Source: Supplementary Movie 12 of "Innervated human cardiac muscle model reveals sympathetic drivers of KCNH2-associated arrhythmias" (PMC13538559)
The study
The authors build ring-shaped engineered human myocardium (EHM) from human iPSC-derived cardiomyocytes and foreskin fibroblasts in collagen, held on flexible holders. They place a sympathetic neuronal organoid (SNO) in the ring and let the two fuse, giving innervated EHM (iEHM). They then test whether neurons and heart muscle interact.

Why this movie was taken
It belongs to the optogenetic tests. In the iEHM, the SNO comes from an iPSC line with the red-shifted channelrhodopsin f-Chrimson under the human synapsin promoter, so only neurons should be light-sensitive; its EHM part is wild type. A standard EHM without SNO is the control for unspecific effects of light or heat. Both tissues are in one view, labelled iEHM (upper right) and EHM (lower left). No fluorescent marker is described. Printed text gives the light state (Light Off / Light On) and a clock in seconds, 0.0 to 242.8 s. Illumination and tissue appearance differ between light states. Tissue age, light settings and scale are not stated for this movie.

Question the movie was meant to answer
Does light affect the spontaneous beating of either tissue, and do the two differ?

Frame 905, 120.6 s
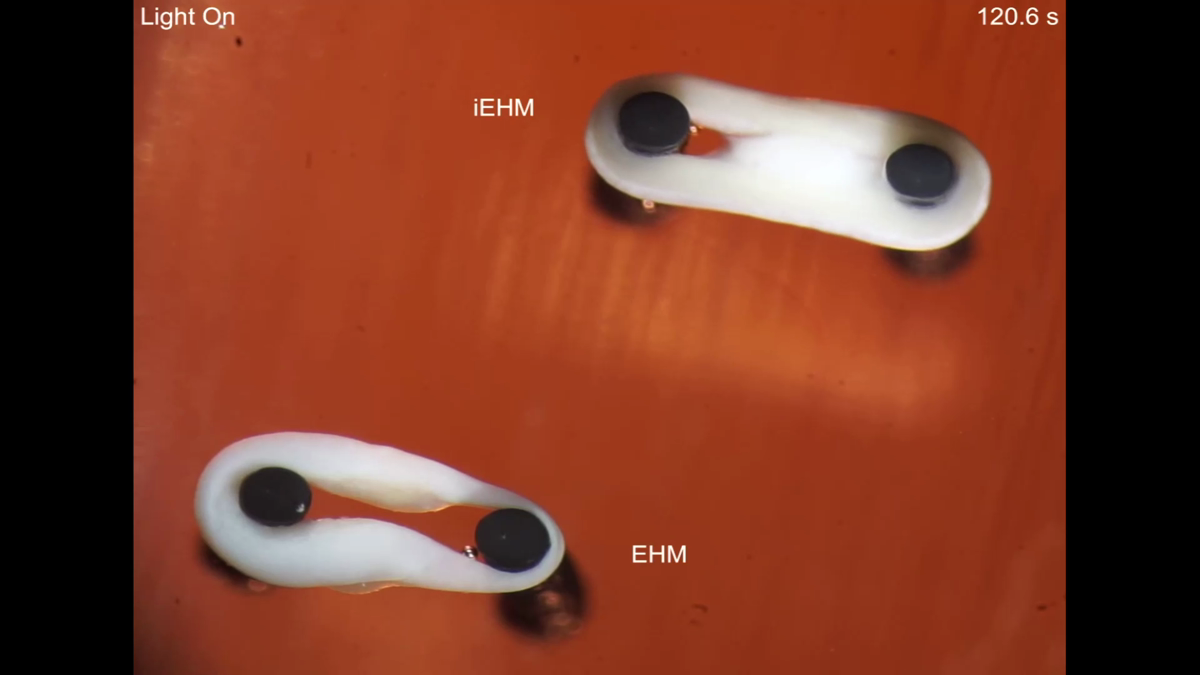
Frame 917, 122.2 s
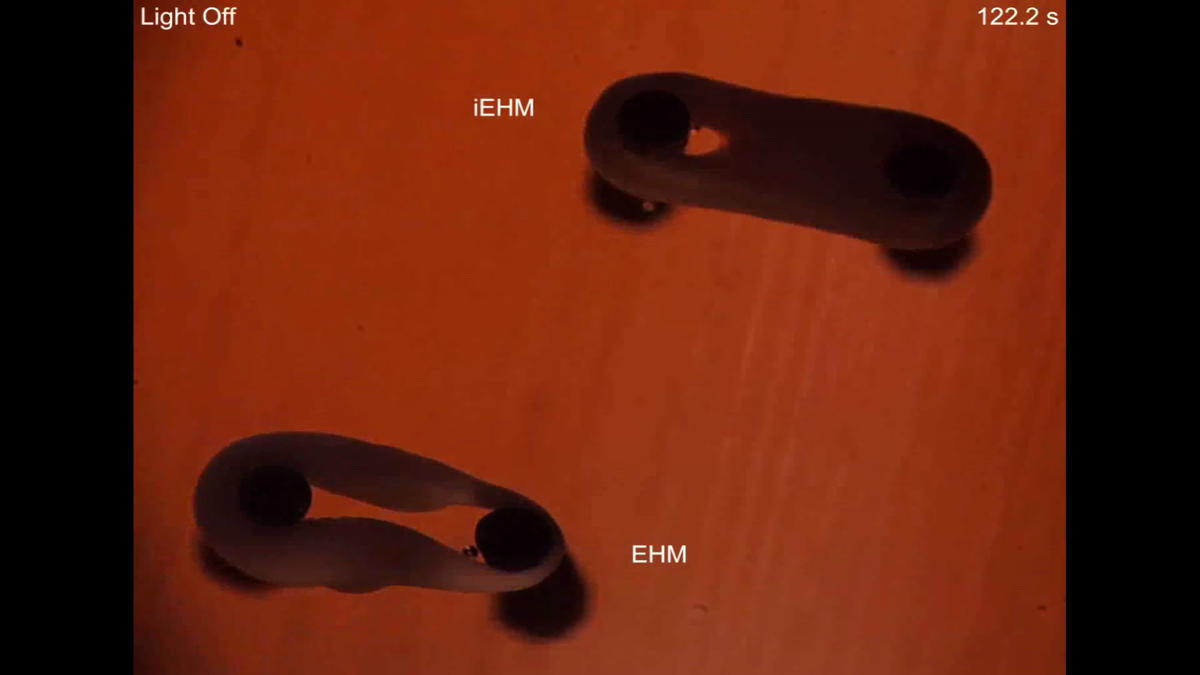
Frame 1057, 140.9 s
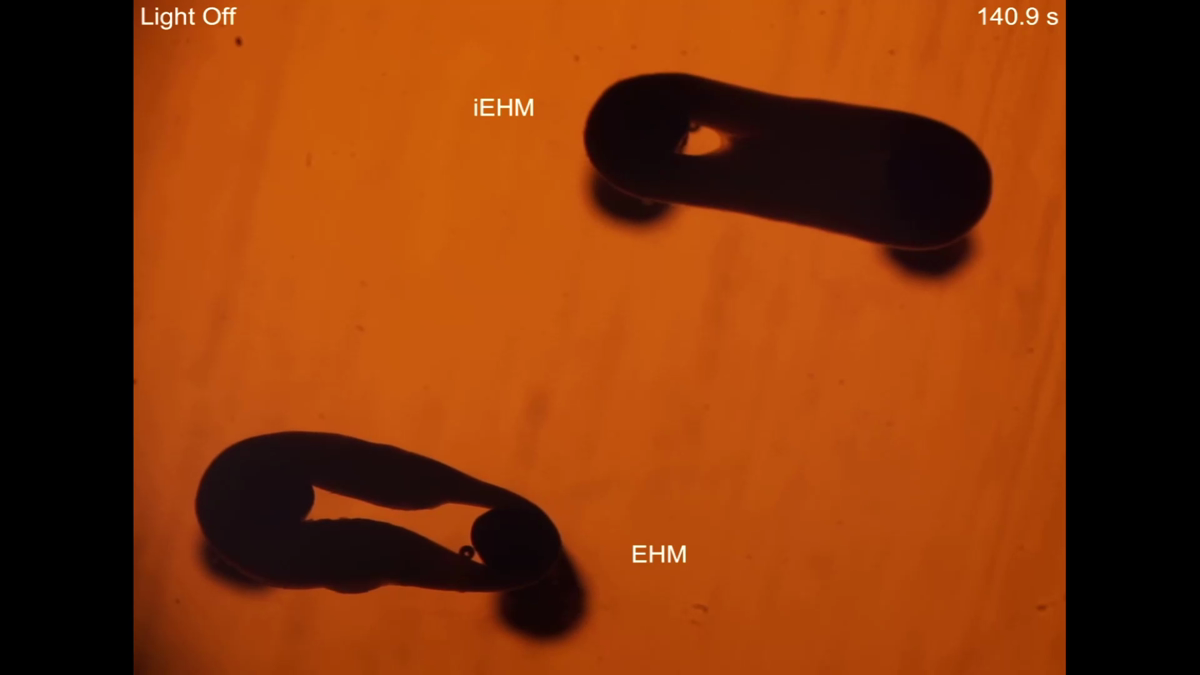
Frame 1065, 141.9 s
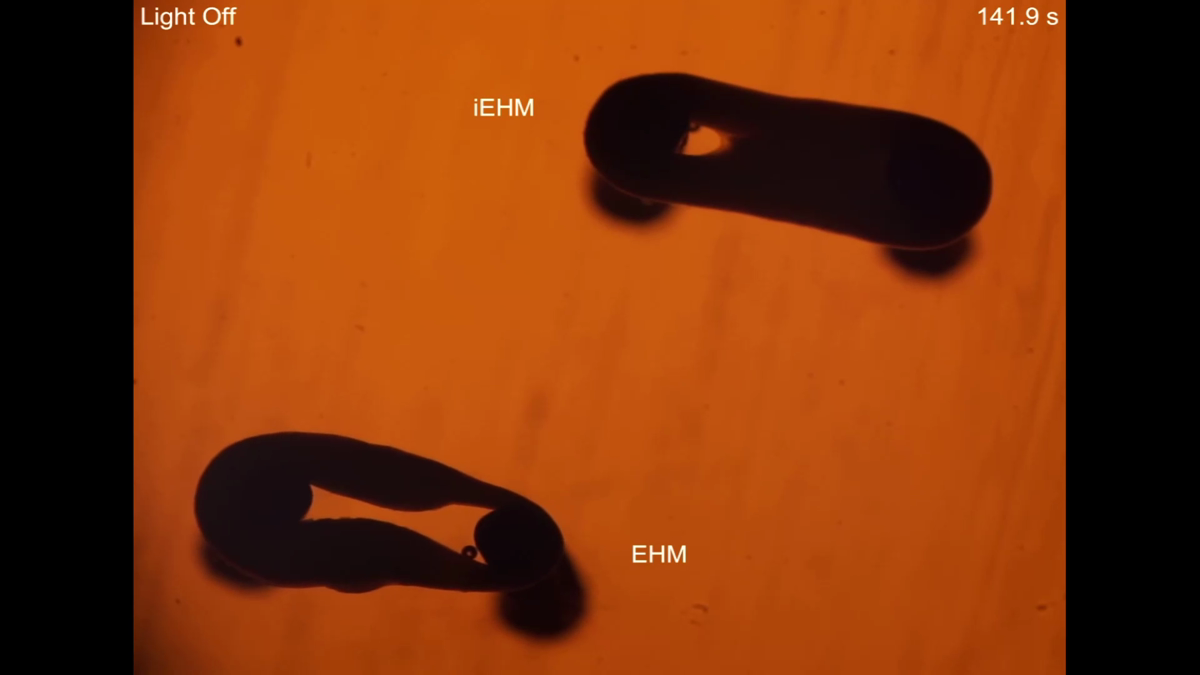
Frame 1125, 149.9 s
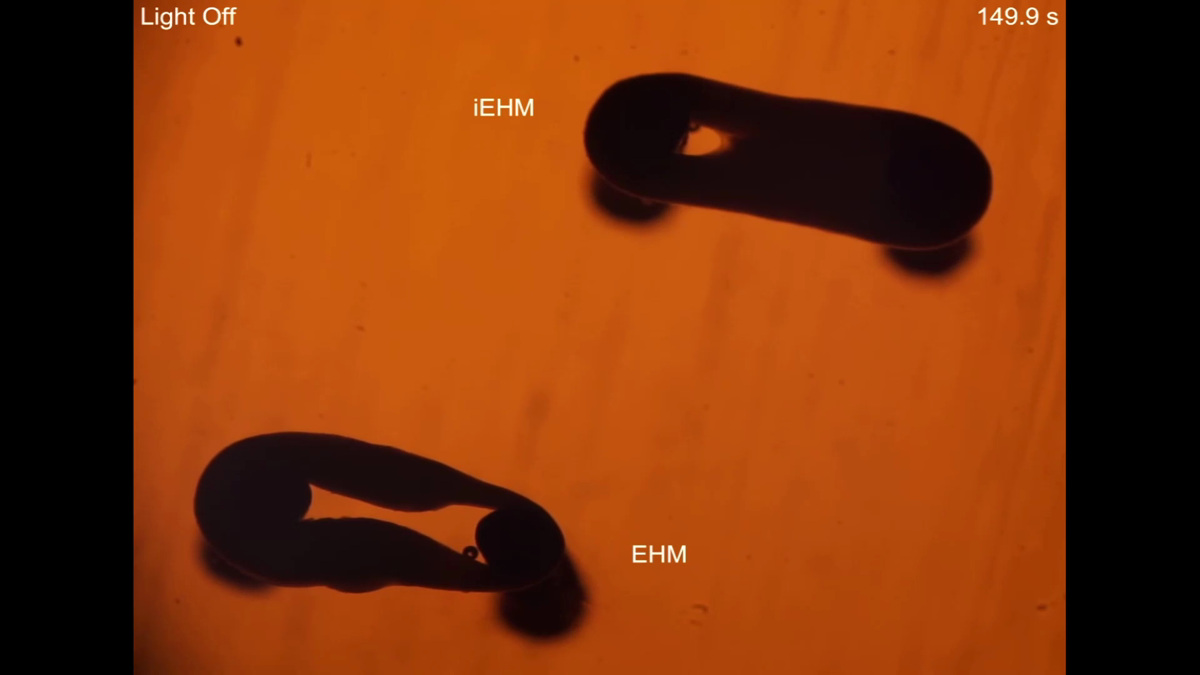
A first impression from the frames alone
Innervated muscle falls silent for about 32 s after neuronal drive ends, then recovers over shortening intervals. Seen: after the last lit beat at 120.1 s the iEHM stays at full length until 152.1 s, then beats near 170.5 and 182.5 s (intervals about 32, 18 and 12 s), against about 7.5 s at baseline. The EHM in the same bath keeps beating every 8 to 11 s. Known: overdriven pacemakers can pause, and simple decay of noradrenaline should bring rate back toward baseline, not below it. Inference: overdrive suppression of the muscle pacemaker, loss of a background neuronal drive that supported the baseline rhythm, or a delayed inhibitory transmitter (for example acetylcholine co-release). If background drive is the cause, the organoid would have taken over part of the muscle's resting rhythm.

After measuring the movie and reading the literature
Heart muscle pauses after light-driven nerve stimulation stops
In the one ring and one light-off event filmed, innervated heart muscle stopped beating for 32 seconds after a minute of light-driven nerve stimulation and then recovered over about 30 seconds, while a nerve-free ring beside it kept beating but slowed gradually.

This rests on one innervated ring and one light-off event. No drug or pacing test exists in the material, so the cause is untested.

The observation itself is real. Length was tracked in every kept frame by two methods. The innervated ring beat about every 7.65 s in the dark and every 3.03 s in light. After its last lit beat at 120.1 s it did not shorten again until 152.1 s, then beat at 170.2 and 182.5 s. From 123 to 151 s its length varied by at most 0.25 px, against at least 8.1 px for each of 47 detected beats, so a missed beat is very unlikely. No duplicate kept frames were found.

One correction matters. The plain EHM keeps beating, but its intervals lengthen from about 6.9 to 11.2 s. The slowing starts before light-off and does not reverse in the second light, so it looks like drift such as cooling (inference). With this removed, the three iEHM intervals are 3.4, 1.7 and 1.03 times expectation. The pause is far beyond drift, and the third interval is already normal for that moment.

Timing bears weakly on cause. As light falls, the next lit beat never comes, an abrupt end for noradrenaline acting through second messengers. Beats were caught about 1.1 s after both light onsets, but the first coincides with an expected baseline beat, so only the second is informative.

The likeliest explanation is overdrive suppression: after a minute at 2.5 times its own rate, the muscle pacemaker is briefly silenced and warms up again, a mechanism described in PMC8178324. The first reader's alternative, that the organoid supported the resting rhythm, is possible but weaker. The plain EHM reaches a similar baseline rate without neurons, and propranolol lowers iEHM rate only modestly below baseline. In its favour, the lit rate fades within each light. Delayed acetylcholine is not excluded, though the authors judge it minor. The 'dark' view is orange, so weak opsin activation at baseline cannot be ruled out. A chance gap cannot be dismissed at n = 1, since the authors' EHM example trace has 10-20 s intervals.

The paper reports only the speed-up. No pause was found in the text passages, supplement, review file or reporting summary; Fig. 3 could not be displayed. Literature searches found no identical report. Electrical pacing of an EHM at 3 s intervals for 60 s would be the decisive test.

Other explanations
1. Loss of a background neuronal drive (tired or silenced neurons after a minute of firing), about 22%. For: abrupt stop; lit rate fades; SNOs fire spontaneously in network bursts (text and legend of Fig. 1h,i). Against: the plain EHM beats at a similar baseline interval (7.2 vs 7.65 s), so neurons are not needed for such a rate; the second light again drives 3.07 s intervals (so no exhaustion is left after 66 s); in Supplementary Fig. 16a propranolol takes responding iEHM only modestly below their baseline, although it would not block a non-adrenergic drive. Not tested.

2. Desensitised f-Chrimson, about 5%. The 'Light Off' view is orange transmitted light, which may weakly excite a red-shifted opsin, so baseline may have been partly driven and then lost after strong light. Background colour hardly changes. Source spectrum and power not found.

3. Delayed inhibition by acetylcholine or a peptide, about 7%. For: cholinergic neurons present, atropine slightly raises iEHM rate. Against: authors call acetylcholine's contribution minor; 32 s is long for muscarinic action. Not tested.

4. Drift such as cooling as sole cause, under 3%. The EHM slows only about 1.2-1.5 times. It contributes.

5. Chance long gap in an irregular tissue, about 8%. Against: baseline intervals 6.4-9.6 s. For: n = 1, and intervals of roughly 10-20 s occur in the authors' EHM example trace (Supplementary Fig. 16b).

6. Artefact (missed beats, splice): no sign in the decoded frames.

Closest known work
Nearest opened for mechanism: PMC8178324 (passages). It explains overdrive suppression by sodium loading and Na-K pump hyperpolarisation and argues it does not govern synchronisation in cardiomyocyte clusters. It has no neurons, light or pause after driving.
Nearest opened for preparation: PMC7289887 (passages). ChR2 sympathetic-like human neurons speed human cardiomyocytes, blocked by propranolol; no post-light pause in the retrieved passages.
Also opened: PMC7363704 (search words gave no match), PMC13464303 (no post-light pause in retrieved passages), PMC8973792 (no match).
Abstract only: PMC4332283 (recovery cycle length up 25 ± 4% after rapid pacing of guinea-pig ventricle; same kind of event, much smaller), PMC10984094 (sympathetic heart assembloids).
Left as new: a pause of this kind following neuronal photostimulation in innervated engineered human muscle, n = 1. Ten searches showed no such report in this open corpus; most hits were seen only as abstracts.

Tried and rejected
Missed beats between kept frames: rejected. Spliced or repeated frames: none seen. Width tracking of the EHM in light: failed, replaced by registration. EHM as a steady control: rejected, it slows and needs drift correction. EHM beats triggering iEHM beats: iEHM beats in the dark follow EHM beats by 0-3.7 s, but at least 3 EHM beats in the pause (123.8, 132.3, 141.4 s) had no partner and lags vary, so not supported. Second light as a repeat of the pause: impossible, the movie ends lit; it repeats only the speed-up. The first light onset as evidence of fast drive: withdrawn, a baseline beat was due then.

